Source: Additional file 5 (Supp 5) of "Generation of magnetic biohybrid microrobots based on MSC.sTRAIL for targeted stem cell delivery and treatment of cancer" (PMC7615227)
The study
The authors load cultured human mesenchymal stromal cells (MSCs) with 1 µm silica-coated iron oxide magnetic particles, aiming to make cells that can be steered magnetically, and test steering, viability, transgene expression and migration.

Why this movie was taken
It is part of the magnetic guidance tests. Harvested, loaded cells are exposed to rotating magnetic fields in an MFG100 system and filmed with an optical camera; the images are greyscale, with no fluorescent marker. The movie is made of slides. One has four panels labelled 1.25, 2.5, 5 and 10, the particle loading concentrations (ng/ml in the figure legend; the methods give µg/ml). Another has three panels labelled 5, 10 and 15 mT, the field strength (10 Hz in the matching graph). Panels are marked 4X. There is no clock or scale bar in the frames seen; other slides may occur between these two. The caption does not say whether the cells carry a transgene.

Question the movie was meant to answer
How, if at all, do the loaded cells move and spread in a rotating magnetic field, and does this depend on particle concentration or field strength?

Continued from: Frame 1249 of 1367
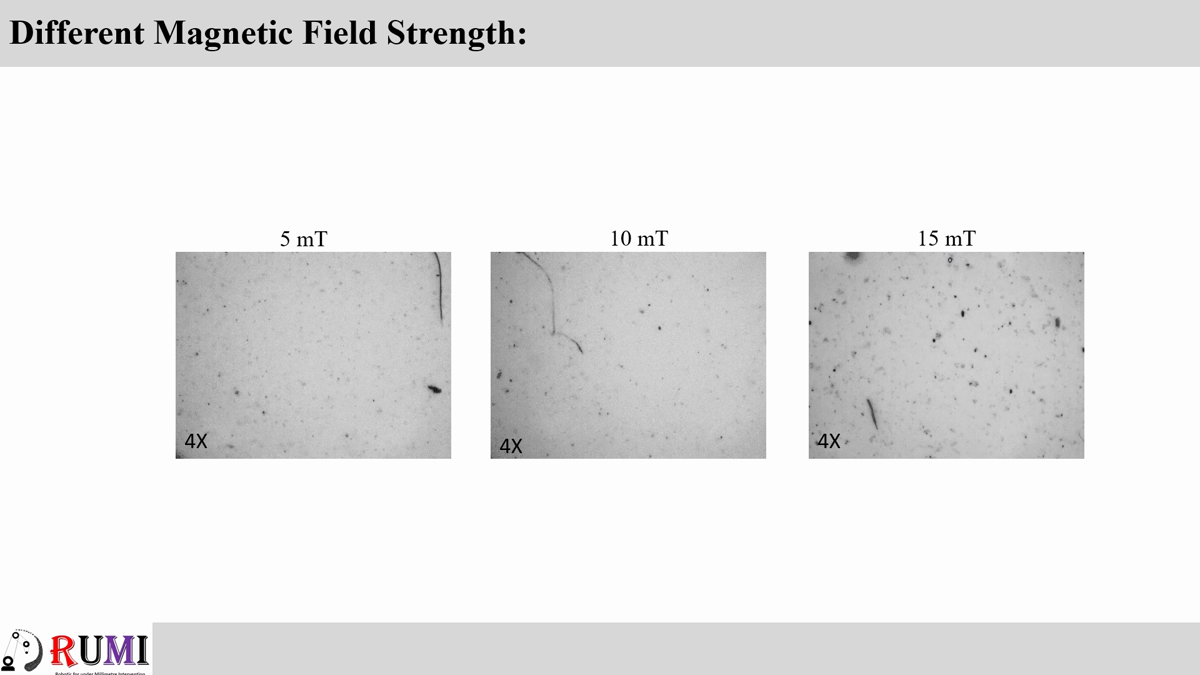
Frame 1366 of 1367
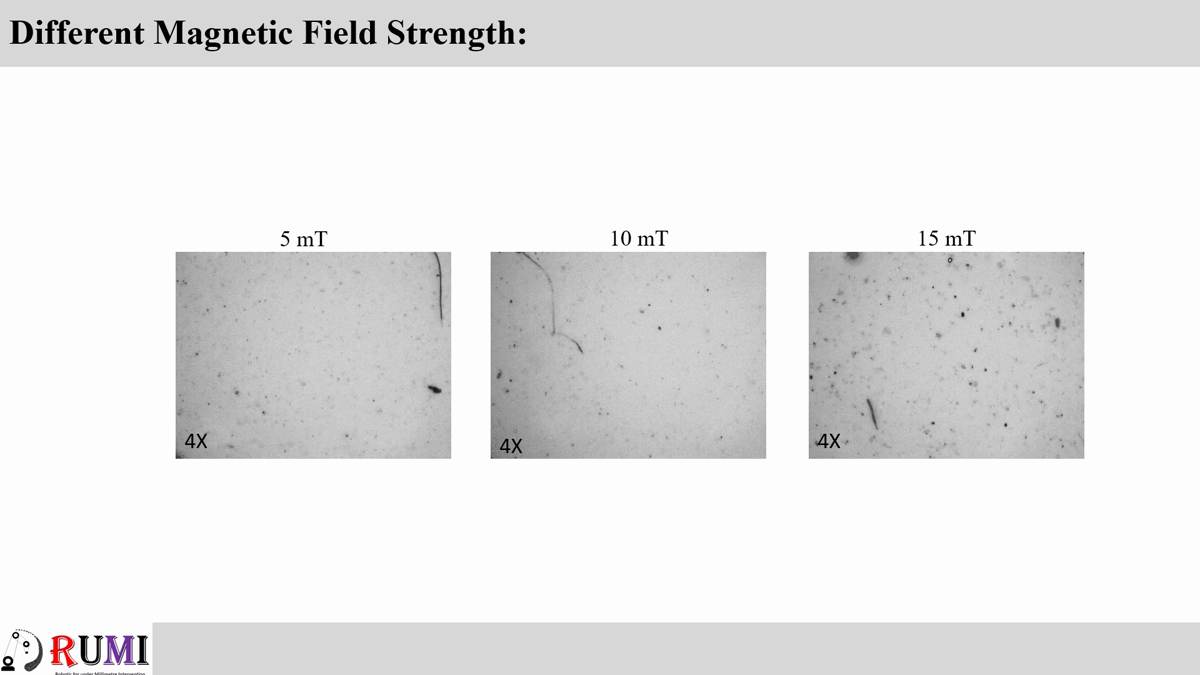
At 15 mT, several rounded cells or small clumps keep travelling the same way, probably rolling under torque from their particle cargo, but contact with fixed neighbours repeatedly interrupts them. The body that had nearly stopped beside a stationary one now comes free and moves well away. The body that led earlier meets a faint stationary one soon afterwards, is held against it for about 90 frames, then breaks off abruptly and moves on, leaving that neighbour behind. While it is held the other body keeps advancing, so the field or flow has not stopped; brief adhesion, friction or short-range attraction probably holds it until the drive wins.

The two bodies that joined end to end earlier behave differently: they stay together and do not move again. Catching can thus be brief or lasting, as variable adhesion to the floor would allow.

A ring-like body along one edge moves about two and a half times as far as the two free-running ones over its first steps before it is lost, while the rod-like debris and many compact bodies stay fixed. Uneven particle loads or traction would explain this spread, although flow is still not excluded.

No long chains or swarm form. The 5 and 10 mT clips have finished. Loaded cells moved at every dose and field strength shown, but these clips cannot firmly rank either factor.

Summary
Harvested mesenchymal stromal cells have released their adhesions, so they lie rounded and passive instead of crawling. Particles inside or on them probably take torque from the rotating field, and contact or drag near the floor would turn that spin into rolling, as it does for magnetic particle clusters (PMC4725760). The 4X views resolve neither the particles nor the spin.

Cells begin dispersed or in loose groups at all four doses (frame 1). Clips then play in turn: 1.25 to about frame 103, 2.5 to 316, 5 to 526 and 10 to 733; then 5 mT from 736, 10 mT from about 946 and 15 mT from about 1156. Stillness outside these windows is playback. Some bodies change outline as they go, as tumbling clumps would.

Many neighbours and the fixed debris stay put, so the view is not drifting. Bodies in a panel mostly share a direction but not a speed. Some join end to end: at 5 by frame 514, at 10 near frame 646 and at 15 mT near frame 1222. No long chains or swarms form.

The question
The movie answers this partly. Some loaded cells or small clumps travel over much of the field on nearly straight paths, most clearly at 1.25 (by frame 103), 10 (about 545–733), 5 mT (736 to about 868), 10 mT (about 1050–1156) and 15 mT (about 1180–1366). They do not swarm; at 5, old loose groups break up while a few short units form. Rolling fits best, but without visible rotation, a field-off period or unloaded cells, fluid flow is not excluded.

Dependence on dose is only hinted at. About a quarter of the bodies that could be followed moved at 1.25 and 2.5, against about four in ten at 5 and 10, and typical movers at the higher two doses covered about half as much again per frame. Field strength shows no clear trend: few bodies moved at each strength, and the fastest cover about the same distance per frame. Density, clump size and unknown playback speed differ between single clips, and there is no scale bar, so neither factor can be ranked.

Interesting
1. Neighbours respond unequally: at 10, one ring-like body passes a similar one that stays nearly still and is later joined from behind by a smaller traveller (about frames 545–650). Uneven particle uptake or floor grip could explain the difference, and magnetic attraction or adhesion the joining. I am confident of both events, not their causes. Test: count particles per cell after tracking, and repeat on a non-adhesive floor.

2. Elongated bodies turn to point along the direction of travel: at 5, from under four in ten before motion to about eight in ten by frame 508, with a similar shift at 10. They move too little per frame for blur to explain it. Magnetic pairs turned in a plane containing the travel direction would do this, but elongated particles on a wall can also align with flow (PMC10620997). Confidence is high for the alignment, moderate for a magnetic cause. Test: turn the field axis without changing any flow, at higher magnification.

3. At 15 mT, two bodies are each held against a stationary neighbour and then leave (frames about 1222–1260 and 1270–1357), while a third joins another and both stop for good. Adhesion or short-range magnetic attraction could hold them, with the drive sometimes winning. I am confident of the catching and release, unsure of the cause. Test: film such encounters at high frame rate, using unloaded neighbours or blocked adhesion.

